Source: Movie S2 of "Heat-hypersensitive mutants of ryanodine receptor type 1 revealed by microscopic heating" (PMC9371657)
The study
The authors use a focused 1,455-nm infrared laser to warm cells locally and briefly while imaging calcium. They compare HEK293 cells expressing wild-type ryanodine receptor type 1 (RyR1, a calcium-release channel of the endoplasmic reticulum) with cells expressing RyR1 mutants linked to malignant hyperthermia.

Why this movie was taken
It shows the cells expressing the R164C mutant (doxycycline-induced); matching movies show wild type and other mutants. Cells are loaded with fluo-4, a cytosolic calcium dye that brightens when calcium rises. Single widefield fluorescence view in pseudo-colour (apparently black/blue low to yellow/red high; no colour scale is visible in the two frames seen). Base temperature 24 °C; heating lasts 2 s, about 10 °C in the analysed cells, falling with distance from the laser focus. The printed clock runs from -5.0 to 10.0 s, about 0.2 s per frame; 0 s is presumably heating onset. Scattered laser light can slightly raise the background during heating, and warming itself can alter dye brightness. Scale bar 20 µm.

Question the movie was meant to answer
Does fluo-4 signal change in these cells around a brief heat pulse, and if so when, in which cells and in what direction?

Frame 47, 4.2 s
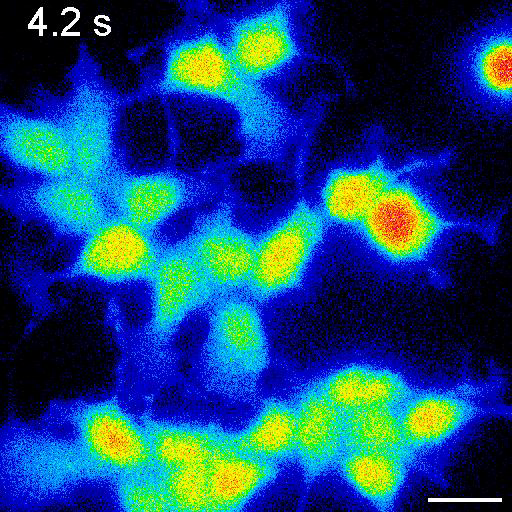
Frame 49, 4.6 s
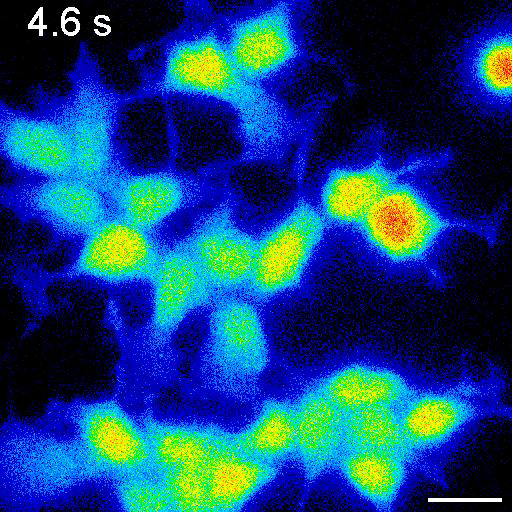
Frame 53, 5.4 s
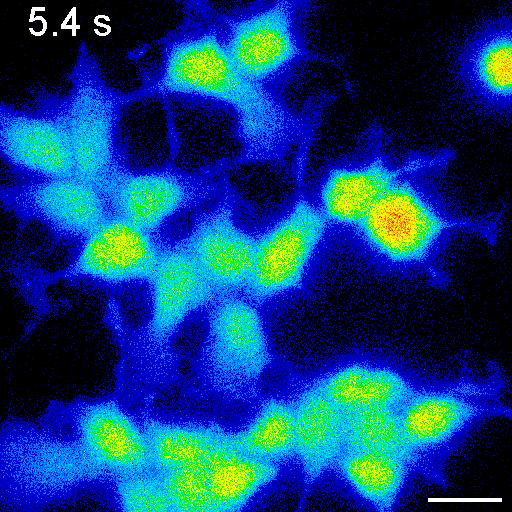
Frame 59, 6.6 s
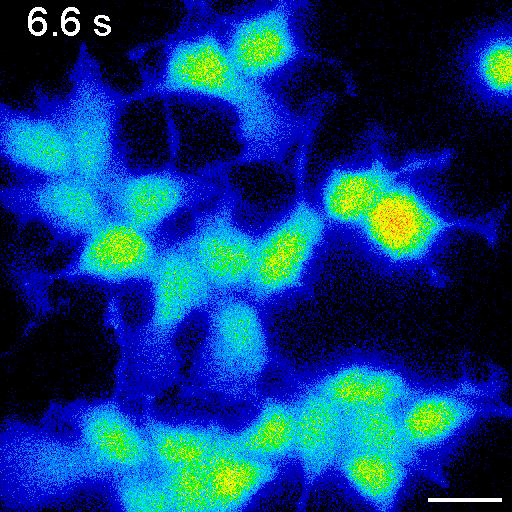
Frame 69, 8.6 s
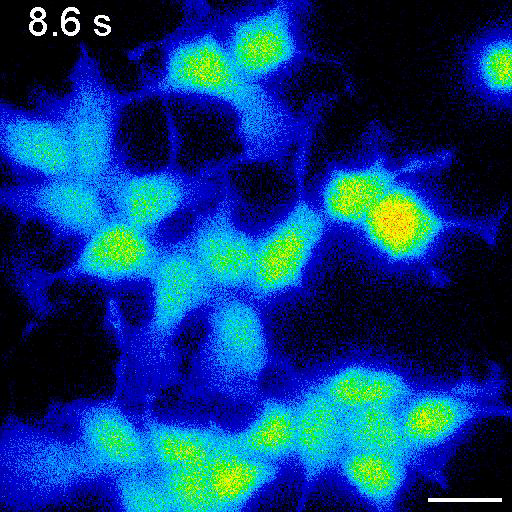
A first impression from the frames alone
Cytosolic calcium signal settles below its pre-heating level and stays there. Fluo-4 passes through the resting level at about 4 to 5.5 s without slowing, then levels off by 8.6 to 10 s roughly 5 to 25% below rest in most cells. The brightest cell is visibly weaker at the end than at the start. The flat baseline argues against bleaching, and stable outlines argue against focus drift. Inference: partly emptied stores leak less and are refilled by less inhibited SERCA, or pumps stay stimulated. A mutant that raises resting leak would leave calcium room to fall. Heat-related dye loss or a lasting dye change is an alternative.

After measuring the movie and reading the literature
Cell calcium signal dips below rest after heating
After a two-second heat pulse, the calcium-dye signal in cells carrying one malignant-hyperthermia mutation fell below its starting level in all 23 regions measured in one movie, a dip that the authors plot but, in the passages read, do not discuss.

Cells with the R164C channel mutation release calcium when warmed for two seconds. Does their signal then fall below its starting level and stay there?

The tests that would settle the cause could not be run: there is no ratiometric dye, second pulse, calcium-entry measurement or ER sensor at 24 °C. Two results also speak against the first reader's store-refilling idea. Dip depth does not follow release size, and at 36 °C cells with the store pump or release channel blocked still sag slightly without a clear burst.

The fall itself is seen. In Movie S2, 23 of 23 regions end below rest, median -17%, while the same comparison within the baseline never exceeds 3.3%. Counting pixels by colour order agrees, so the sign does not depend on my calibration. Position and sharpness are stable. Baselines rise in 16 regions and fall in 7; drift could explain 1 of 23 dips, leaving 22. The authors' linear average shows only about 5-7%, so the movie exaggerates the size. 'Stays there' holds to 10 s. At 24 °C the plotted signal climbs back towards rest by 20 s.

A fall in calcium is likely but unproven. Under the same pulse, wild-type and uninduced averages return to rest, although 5 of 13 wild-type regions end low. Y523S ends low in 0 of 6. In the plots the dip is larger with stronger heating and hardly visible at 1-3 °C. In the movie it is deeper near the laser (rho 0.53, p=0.009), though resting brightness may confound this. Dye loss fits the distance effect and the unrecovered sag at 36 °C, but not recovery at 24 °C or the Y523S result.

Which flux changes is open. The R164C ER signal stays about 10% low at 36 °C, which fits stores that are emptier and leak less. The sag is missing in calcium-free medium and 2-APB, which hints at less entry from outside. That hint is weak: the averages are small, the temperature differs, 2-APB is unspecific, slow clearance may hide a dip, and wild-type and uninduced cells in thapsigargin sag too.

The source paper, the only paper opened, plots the dip in Figs. 2C and S7; the passages read do not comment on it. Fig. S2, its raw-data version, was not opened. Six searches found no evident earlier account.

Verdict: real in one movie and repeated in the authors' plots, already in print as data, modest in size, mechanism untested. Best next test: a ratiometric dye with manganese-quench measurement of entry 5-15 s after the pulse, and an ER sensor at 24 °C.

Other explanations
- Pumps remain stimulated after heating: 0.15. The authors propose heat-activated SERCA during heating. Against: Y523S falls most during heating yet ends above rest in 6 of 6 regions; SERCA alone does not explain the thapsigargin sag.
- Heat-related dye loss or lasting dye change: 0.12. For: deeper near the laser; sag at 36 °C without burst in thapsigargin or ryanodine and no visible recovery in R164C by 20 s. Against: Y523S 0 of 6 below rest; uninduced mean back at rest; recovery by 20 s at 24 °C.
- Photobleaching: 0.04. Against: 16 of 23 baselines rise. It, or slow drift, could explain 1 of 23 regions.
- Focus or movement: 0.02.
- Display scaling: cannot make the sign, which is in the authors' linear plots, but probably inflates the size.
- End of spontaneous calcium activity: 0.05 for S2, whose baselines are steady; it fits the single bright cells in S1 and S3.

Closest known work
The only paper opened, and the nearest, is the source PMC9371657: same dip plotted in Fig. 2C and S7, same cells and pulse. What is left as new is only naming and measuring it per region; the drug-panel pattern is the authors' data, re-read.
Not opened, seen only as search abstracts: PMC4785612 (RyR leak shapes cardiac calcium decay; not a dip below rest), PMC7202670 (store-operated entry shapes RyR2 signals; no heat abstracted), PMC9890232 (STIM1/ORAI1 as a cold sensor; no RyR1 or heat pulse abstracted).
Six searches returned no evident paper on a heat-pulse undershoot in RyR1 cells; that is not proof of absence.

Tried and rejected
Drift, focus and saturation were measured and do not explain the dip. Bleaching or slow drift is rejected for 22 of 23 regions, not for 1. The first reader's 5-25% is close to the movie measure of 7-30%, but the linear plot gives about 5-7%, so the movie size is not relied on. A link between release size and dip depth was sought and not found. The -58% cell in S1 was set aside because it started high and had no burst. Figures could not be digitised in the sandbox; plot values are by eye. My earlier draft cited temperature recovery from Fig. 1C, which I had not opened; that argument is withdrawn. It also miscounted the searches: six, not seven.

